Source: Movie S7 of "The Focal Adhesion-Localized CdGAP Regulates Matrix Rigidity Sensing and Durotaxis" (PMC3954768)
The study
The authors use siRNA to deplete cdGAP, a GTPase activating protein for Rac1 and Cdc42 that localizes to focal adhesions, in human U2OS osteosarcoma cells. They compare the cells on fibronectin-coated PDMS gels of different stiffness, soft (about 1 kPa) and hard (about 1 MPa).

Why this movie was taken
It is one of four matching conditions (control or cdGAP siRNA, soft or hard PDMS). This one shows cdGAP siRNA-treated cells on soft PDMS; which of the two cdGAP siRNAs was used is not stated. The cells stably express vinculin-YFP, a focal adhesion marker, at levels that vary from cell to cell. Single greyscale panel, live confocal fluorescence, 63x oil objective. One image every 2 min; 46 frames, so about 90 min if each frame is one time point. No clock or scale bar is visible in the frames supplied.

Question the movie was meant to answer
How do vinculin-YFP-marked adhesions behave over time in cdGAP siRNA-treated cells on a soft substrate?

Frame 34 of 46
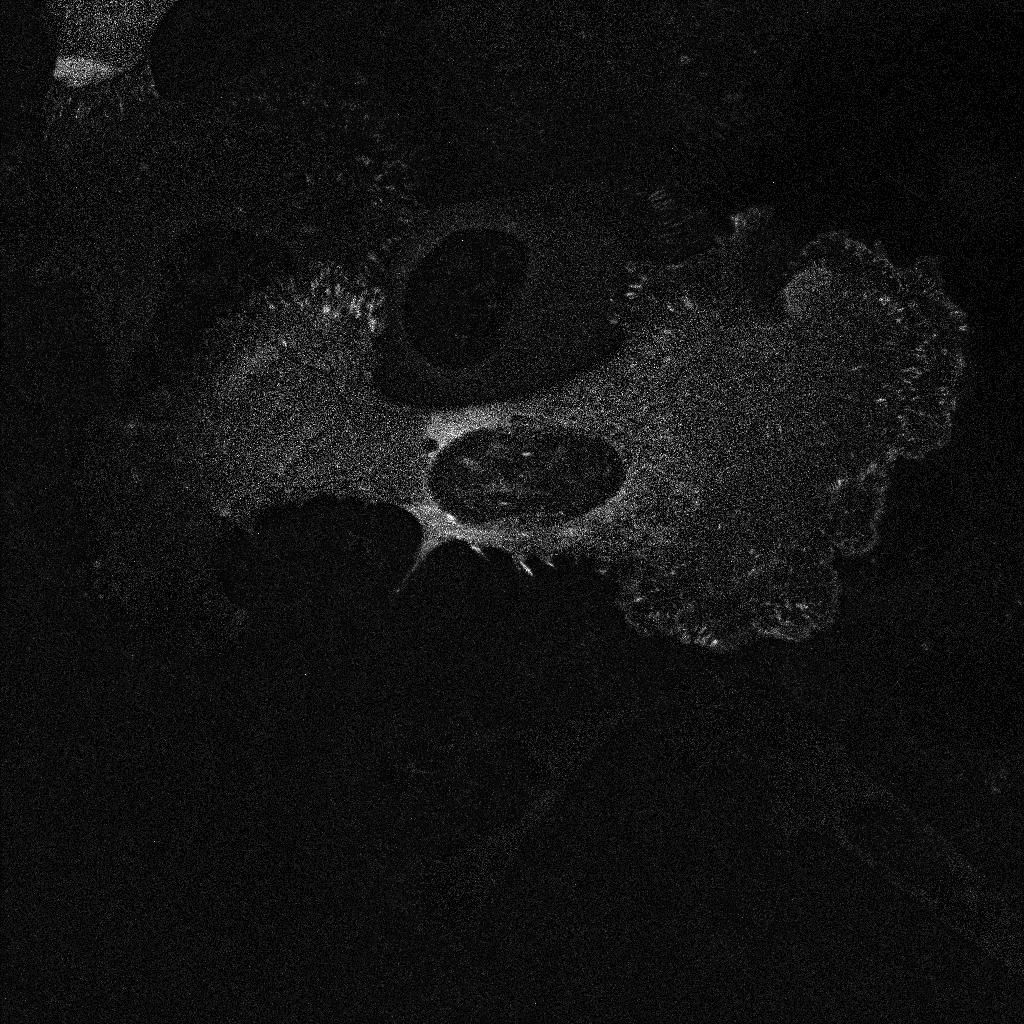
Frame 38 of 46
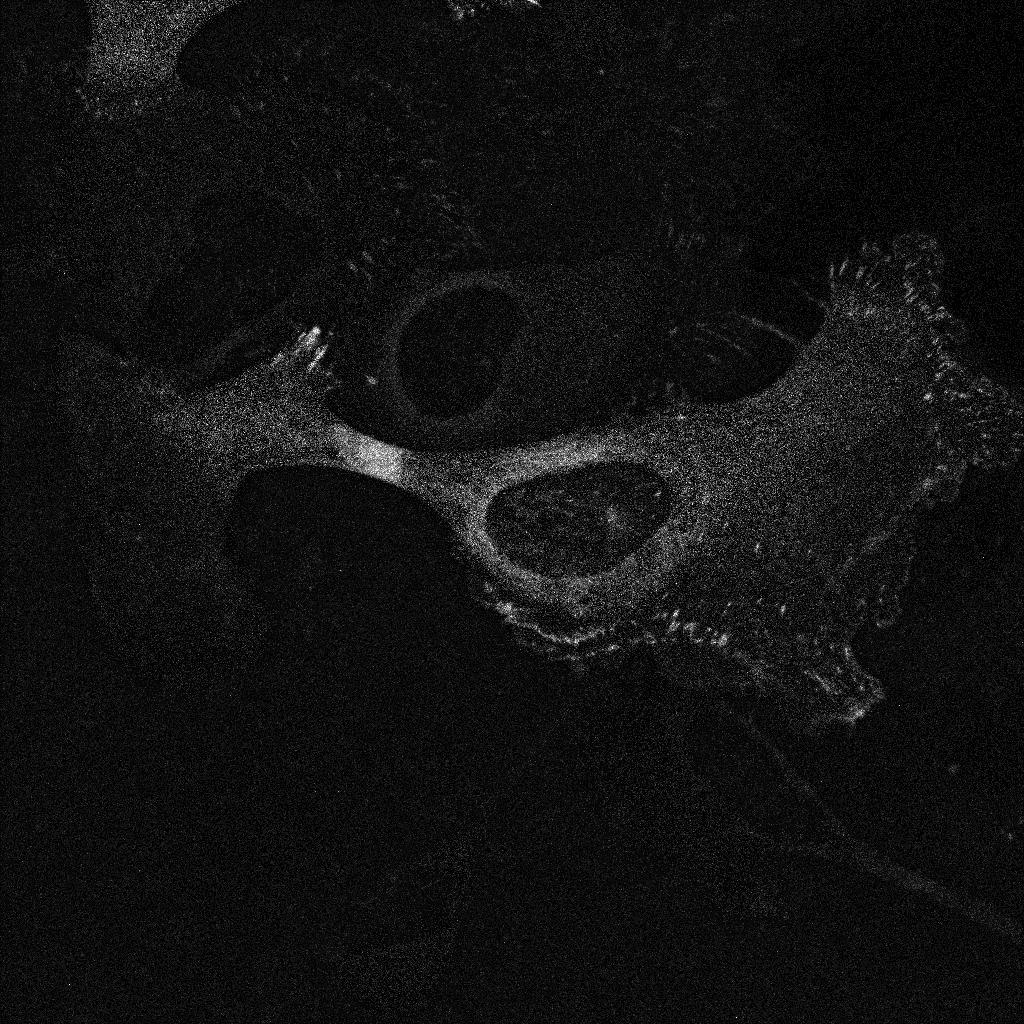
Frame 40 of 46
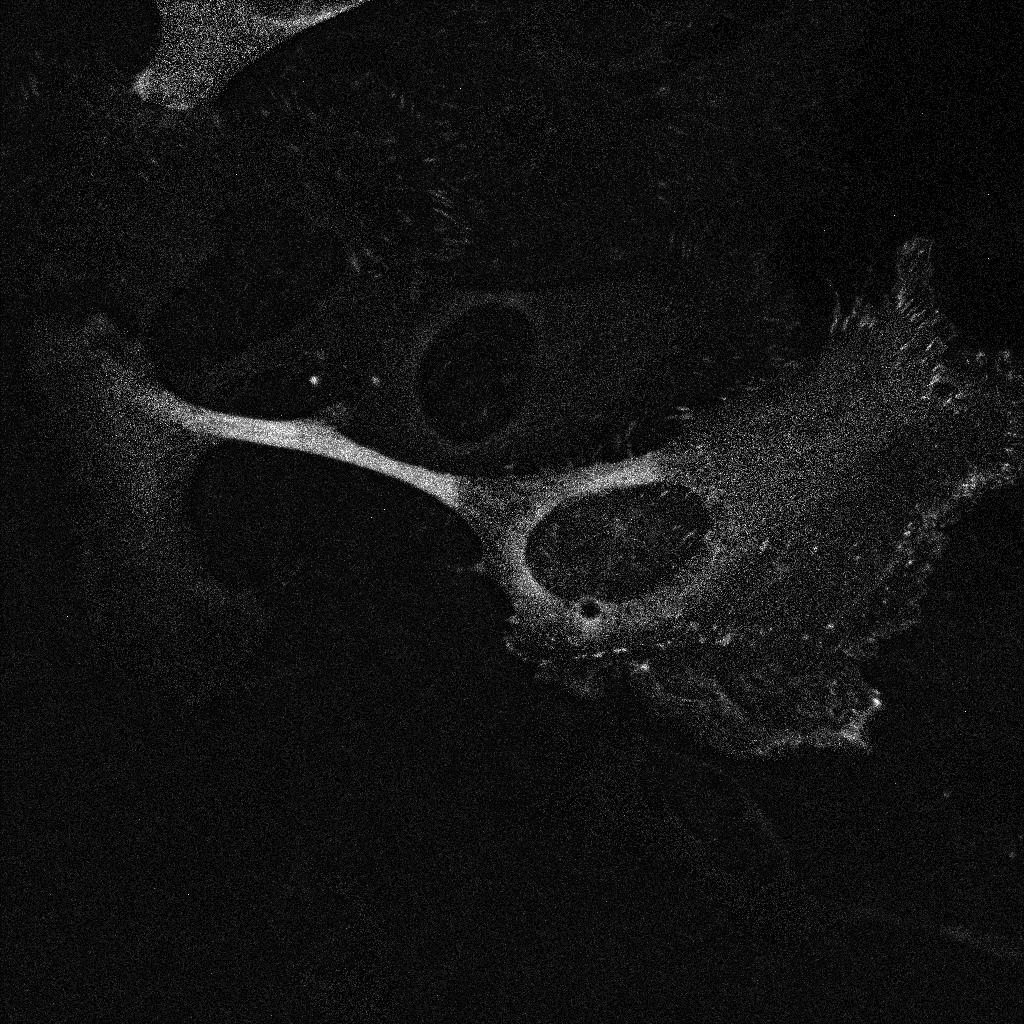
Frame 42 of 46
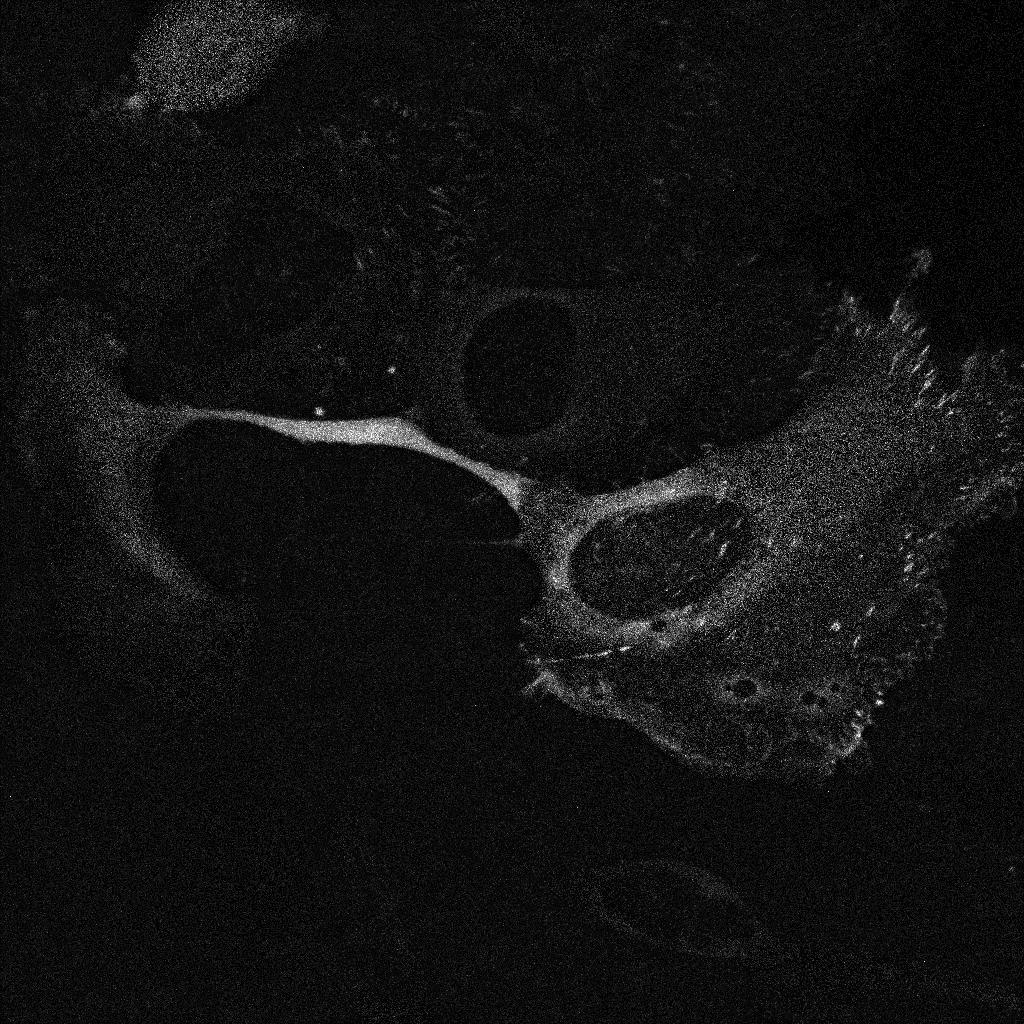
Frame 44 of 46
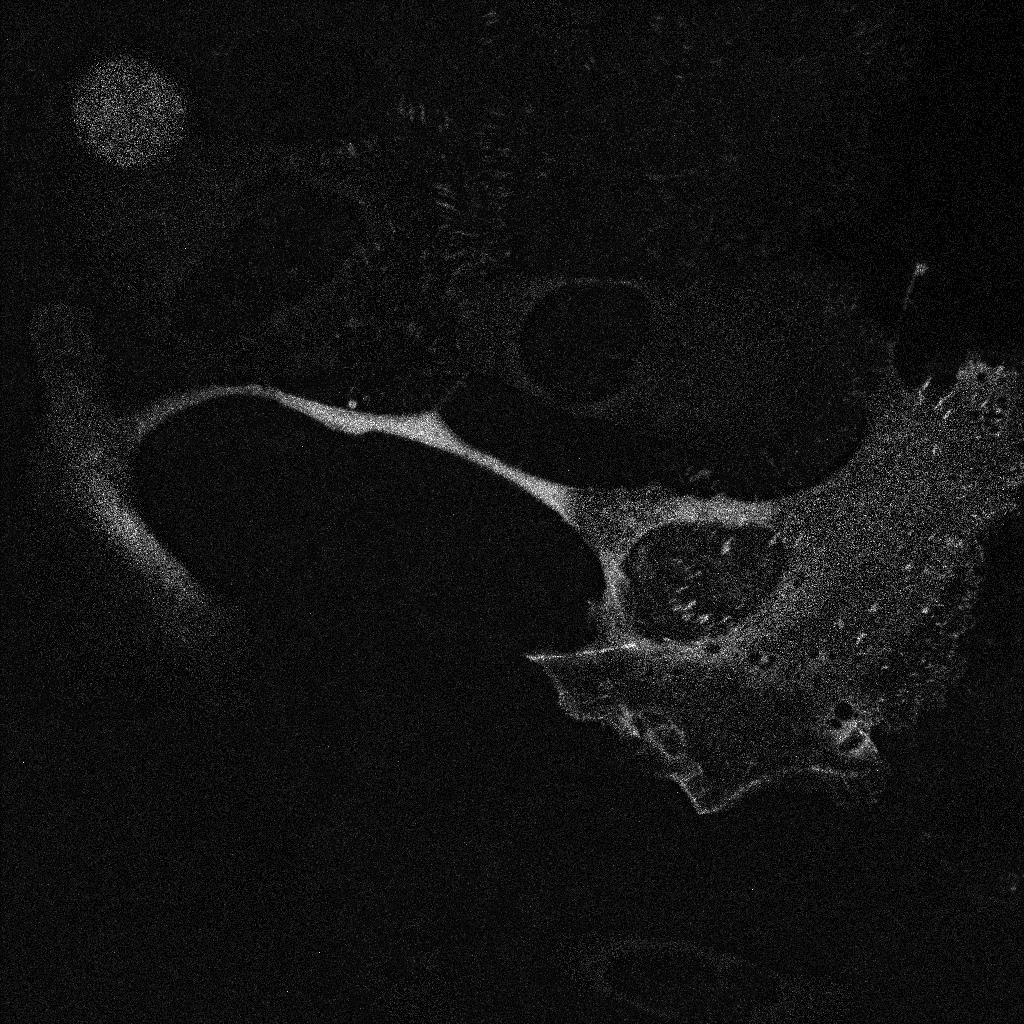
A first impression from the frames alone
A flat arm turns into a bright cord behind a sharp, travelling boundary. In the frames, the stalk first shows a short, bright, evenly filled segment with abrupt, step-like ends (frame 38). The segment lengthens (frame 39), and by frame 40 most of the arm is one smooth bright cord. Gradual draining of cytoplasm should give a smooth gradient, so the step suggests a moving transition from a thin adherent sheet to a thick, perhaps detached cylinder, like a dewetting front. A similar abrupt step marks the base of the tailed cell's tail in frames 3-7. The far corner's adhesions are lost over the same interval (frames 38-40), so peeling could drive the front or be driven by it. Thickness is inferred from diffuse vinculin-YFP and was not measured.

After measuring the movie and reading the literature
Bright cord's sharp edges come from background subtraction
The sudden bright segment in the stretched cell arm is very probably made by image processing, which subtracts most of the signal where the cell is wide and spares it where the arm is narrow, so the step is not evidence that a flat sheet turned into a thick cord.

First, what is missing: no unprocessed frames or z-stack exist here, so the cause is inferred from the published pixels.

As the crescent cell pulls away from its old front, the connecting arm narrows and the far corner's adhesions shrink and vanish over frames 37-40. The first reader saw an evenly bright segment with abrupt ends lengthen, and proposed a flat sheet converting to a thick cord behind a moving front.

The segment is in the pixels, in one arm of one cell, with a similar step at a second cell's tail. On the nuclear side brightness falls 3.2-3.6-fold across a step with sigma 2-5 px, moving from x = 400 to 532 over frames 38-43. The far side is clearly sharp only in frame 39. The first trace is a bar in frame 36, beside a vacuole. In frames 39-42 the step is near vertical in the image although the arm slopes. Pixels are uniformly dim once a square wider than 40 px fits locally.

Noise is the strongest test. More light should bring more photon noise. At 9 of 9 measured arm steps the mean changes 1.9-4.6-fold but the variance only 0.74-1.39-fold; at 6 of 6 correctly located tail steps, 1.9-3.2-fold against 0.62-0.99-fold. Near-zero pixels are commoner on the dim side in 15 of 15. This is the signature of a pedestal subtracted from wide regions, and Methods state that such movies were background subtracted. Algorithm and radius are my inference.

A synthetic flat strip through a radius-20 rolling ball reproduced the step and retained noise. Uniform silhouettes predicted the step within 4 px in 4 of 5 frames, but this depends on the silhouette threshold: at a higher one radius 20 misses by 12-32 px and radius 18 fits best.

Other results cut against or do not discriminate. At matched mean, wide regions are noisier than narrow ones in S7, but also in S8, where I noticed no step; S6 shows no excess. Processing S6 and S8 made no obvious step. Square and disk kernels fit alike. Steps were seen in 0 of 3 other fluorescence movies by eye.

So the travelling front is best read as the point where the narrowing arm becomes too thin for the subtraction kernel. Narrowing, adhesion loss and perhaps lifting of the blurry far corner look like ordinary retraction. In this movie diffuse brightness should not be read as thickness. No figure shows the step.

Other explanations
Real sheet-to-cord thickening or dewetting (about 4%). For: the arm narrows and the far corner loses its adhesions over the same frames. Against: a real 1.9-4.6-fold rise in detected light should raise noise variance similarly; it changed 0.74-1.39-fold at 9 of 9 arm steps.

Focus step, or arm lifting off the gel (about 2%). Same failed noise prediction. The far corner does go blurry in frames 40-46, so lifting there is plausible but is not the step; untested without z data.

Arm passing over or under a neighbouring cell (about 1%). In stretched images the neighbour's boundary does not track the arm step; a dim cell does adjoin the tail base.

Display gamma or detector compression (under 1%). A single curve would give one variance per mean; S7 shows two, by width. The S8 result weakens this test's specificity, but compression also does not explain zeros appearing on the dim side of the step.

Scan or stitching discontinuity (under 1%). The step is confined to the arm and tail; other cells do not jump there.

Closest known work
Nearest opened: PMC7901331 (passages read), a wavelet background subtraction paper that describes the rolling ball: the sphere cannot intrude into narrow features, so the algorithm acts as a low-pass filter. Same: the principle that narrow features are spared and broad signal is taken as background. Differs: the passages read do not describe step-like edges inside a cell. What is left as new is only a caution about this movie; no new biology.
PMC8418531 (abstract seen in search only): background subtraction creates artefacts at low-signal cell edges in ratio imaging. Same: processing artefact in cell imaging. Differs: ratio division.
PMC6863396 (abstract seen in search only): rear retraction driven by membrane tension and caveolae. A biological neighbour; its abstract describes no brightness front.

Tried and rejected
- Neighbour-cell overlap: the boundary does not track the arm step.
- Rolling-ball radius 50: does not give the pattern; 16 mostly misses; 18-24 give steps, best value depending on silhouette threshold.
- Square versus disk kernel: not distinguishable by AUC.
- Creating steps by processing S6 and S8: none obvious, uninformative.
- Matched-mean noise in the other movies: S6 flat, S8 positive, S5 too few pixels; so the test is supportive, not specific.
- Tail-step erf fits: mostly failed. An automated step search returned nothing and was replaced by a check, where frame 1's tail step was mislocated and left out.
- Hand-placed 'wide body' patches in a check missed the cell (mean 15-18) and were not used.

